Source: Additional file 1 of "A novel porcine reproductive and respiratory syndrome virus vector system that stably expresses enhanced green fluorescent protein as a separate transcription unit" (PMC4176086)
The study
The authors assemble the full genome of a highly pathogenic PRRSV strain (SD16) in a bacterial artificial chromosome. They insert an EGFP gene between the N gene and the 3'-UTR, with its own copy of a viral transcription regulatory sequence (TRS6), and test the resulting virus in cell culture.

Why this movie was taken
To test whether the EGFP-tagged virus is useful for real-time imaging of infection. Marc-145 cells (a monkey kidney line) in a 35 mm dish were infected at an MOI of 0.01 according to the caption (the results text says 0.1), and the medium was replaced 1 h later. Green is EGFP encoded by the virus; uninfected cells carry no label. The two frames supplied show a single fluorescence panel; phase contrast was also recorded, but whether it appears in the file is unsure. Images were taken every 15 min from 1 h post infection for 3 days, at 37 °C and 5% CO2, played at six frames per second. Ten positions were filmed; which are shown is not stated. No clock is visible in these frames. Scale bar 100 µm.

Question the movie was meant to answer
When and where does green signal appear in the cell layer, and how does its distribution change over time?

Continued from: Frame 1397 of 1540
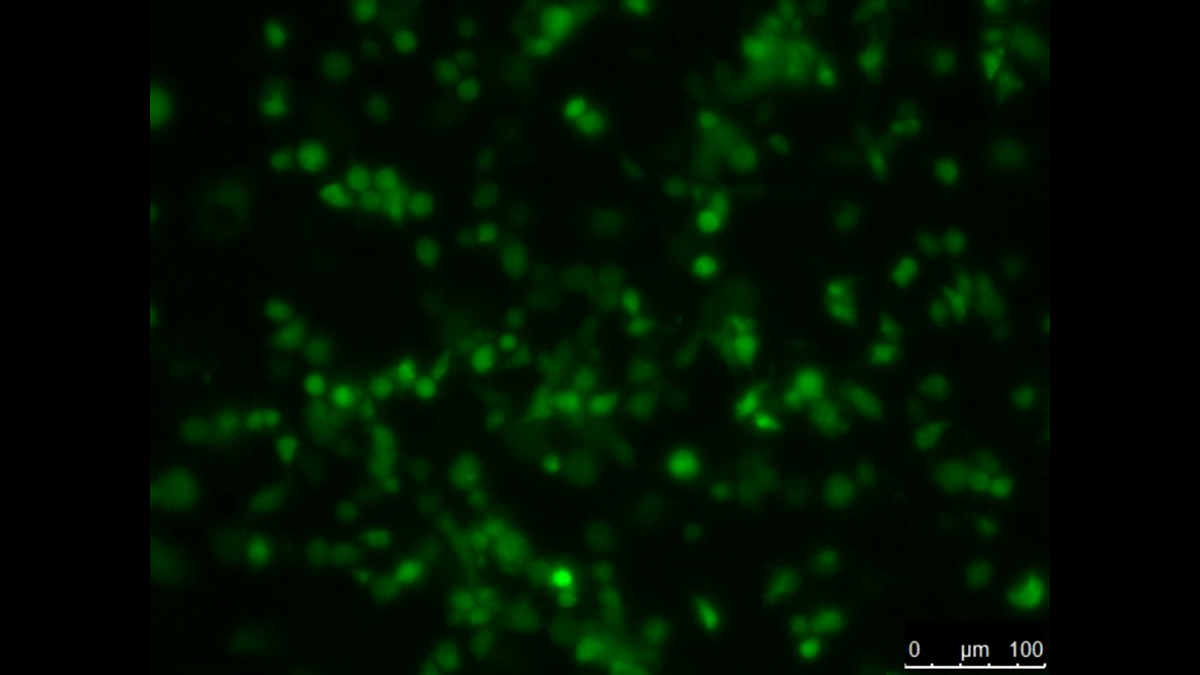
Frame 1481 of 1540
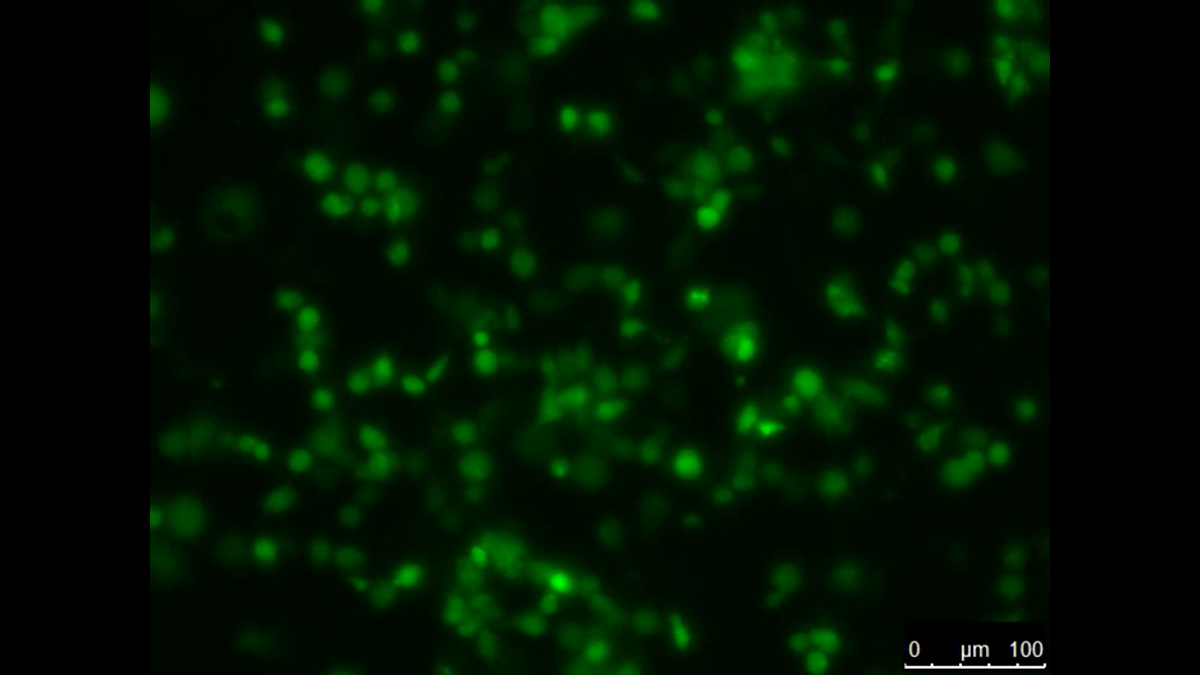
The layer stays in its cytopathic phase, as clustered infected cells pull apart and round up with no clear new EGFP expression, by about 75 h at one image every 15 min. Left of the central knot, a row of cells breaks within about 45 min. Over the next 2 h or so, the two freed cells join the column above in a beaded chain, which suggests that tension persists through the remaining contacts. The ragged mass below resolves into two smooth bodies, so its raggedness probably reflected contracting neighbours rather than break-up.

Below the knot, thin processes withdraw in the second half of the interval, leaving a ring of cells around a dark gap. The very bright cell there loses its tail and elongates, with no lasting loss of signal, so it is being reshaped rather than leaking. At the upper right, a spread group balls into a clump about 50 µm wide, while a tight pair left of it separates without shrinking.

Most cells keep their EGFP even after rounding, arguing against widespread lysis. Detachment and apoptosis remain inseparable without a death marker.

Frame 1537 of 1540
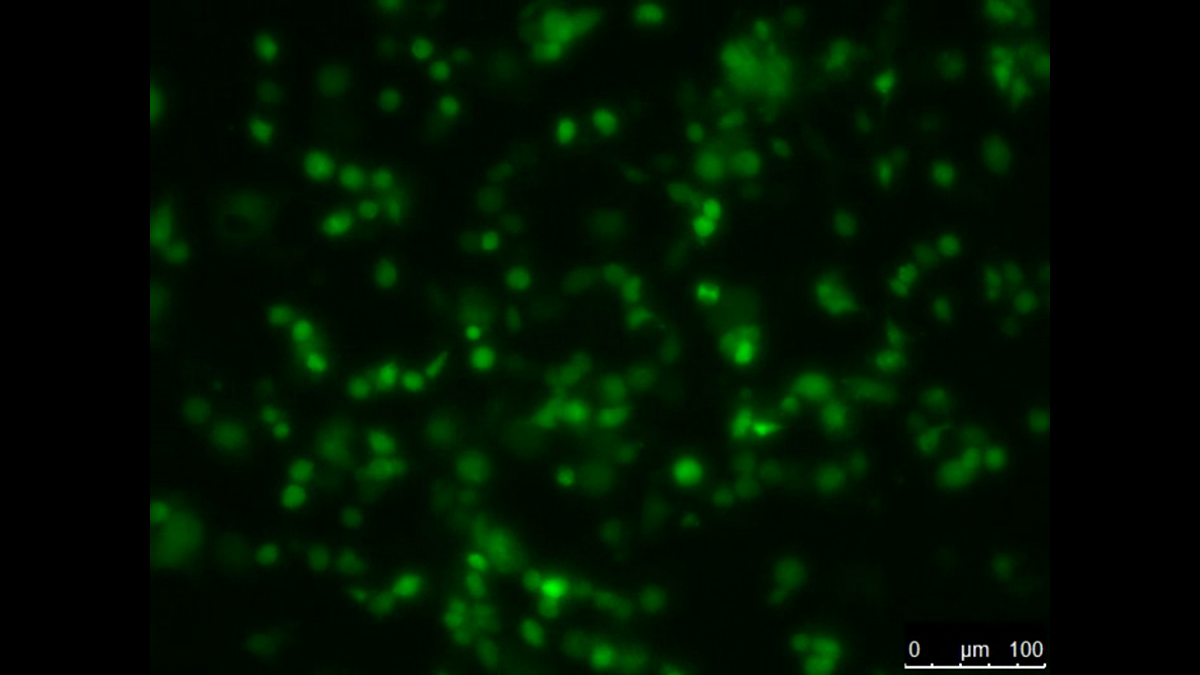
The movie closes at about 78 h, at one image every 15 min, with infected cells separating and starting to come off the dish and no clear new EGFP expression. The lowest cell of the beaded chain left of the knot slides about 10 µm toward the neighbouring row, then vanishes within about half an hour while nearby cells stay bright. It probably detached or left focus, though lysis would look the same.

At far left, the blurred band resolves into separate round cells. The large round body below becomes a diffuse mass about 40 µm wide, probably a loose clump or a cell out of focus. At the upper left, a stacked pair splits, its brighter member moving roughly 20 µm.

Most rounded cells keep EGFP, so widespread lysis remains unlikely. Overall, EGFP went from scattered cells to patches and then across much of the layer, where its total peaked near 51 h and later fell by more than a quarter as adhesion failed; dark areas may be uninfected cells or gaps.

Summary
PRRSV copies its RNA genome in the cytoplasm and makes subgenomic mRNAs, one of which should encode EGFP, so EGFP marks cells actively expressing viral genes. Times take the stated 15 min between images, each held for five movie frames, so the movie ends at about 78 h. For the first hours the layer showed only one weak source of uncertain origin. By about 18 h that source behaved like an infected cell, its total EGFP having doubled, and by about 24 h a dozen or more scattered cells expressed EGFP. By about 31 h more than 70 did, many beside earlier ones, which favours second-round infection by progeny virus; random single cells followed by clusters is also the pattern known in this cell line (PMC1635561). Patches filled in until about 40 h, while older infected cells contracted. From about 44 h few new cells clearly switched on, although total EGFP rose until about 51 h, so cells already infected kept expressing it. Infected cells rounded, pulled away from neighbours and sometimes fragmented or vanished, leaving mostly separate round bodies by 78 h. Most kept visible EGFP, arguing against widespread lysis, but the field's total fell by more than a quarter after 51 h, through leakage, detachment, bleaching or changes in focus or lamp. Apoptosis is likely in some, but without a death marker it cannot be separated from detachment or contraction.

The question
The movie answers this partly. It shows clearly that EGFP is absent from almost all cells at first (frames 1 to 141), appears in scattered cells by about 24 h (frames 461 and 469), expands beside and between them by about 31 to 36 h (frames 613 and 701), and reaches much of the layer by about 48 h (frame 937). It then gathers into compact bodies as cells contract (frames 1249 and 1537). It does not show when infection itself began, what fraction of cells was infected, or whether virus travelled through the medium or directly between cells. Uninfected cells are invisible, only one field is shown, and contraction can make dim cells newly detectable.

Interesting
First, some infected cells rounded and later elongated or became smooth again (around frames 777, 1009 and 1249); one shrank by about 15% in diameter and returned to its earlier size and brightness within a few hours. Early rounding may therefore be reversible contraction or loss of adhesion rather than commitment to death. I am moderately sure; a membrane label, a caspase reporter and a membrane-permeability dye would test it.

Second, dim cells collapsed by about 44 h while the brightest round cell persisted (frame 857), losing about half its signal only much later. Collapse may depend on infection age or host response more than on the amount of viral expression. I am unsure, because thickness alters brightness and the brightest cell saturates the recording; tracking many cells with a constitutive volume marker would test it.

Third, a fluorescent body about 60 µm wide crossed the layer in three images at about 64 to 65 h (just before frame 1293). If it was a clump of detached infected cells, such clumps could carry virus to distant sites. I am fairly sure it floated, but its role in spread is a guess. Comparing distant foci under liquid and semisolid medium, then with neutralizing antibody, would help separate the routes.

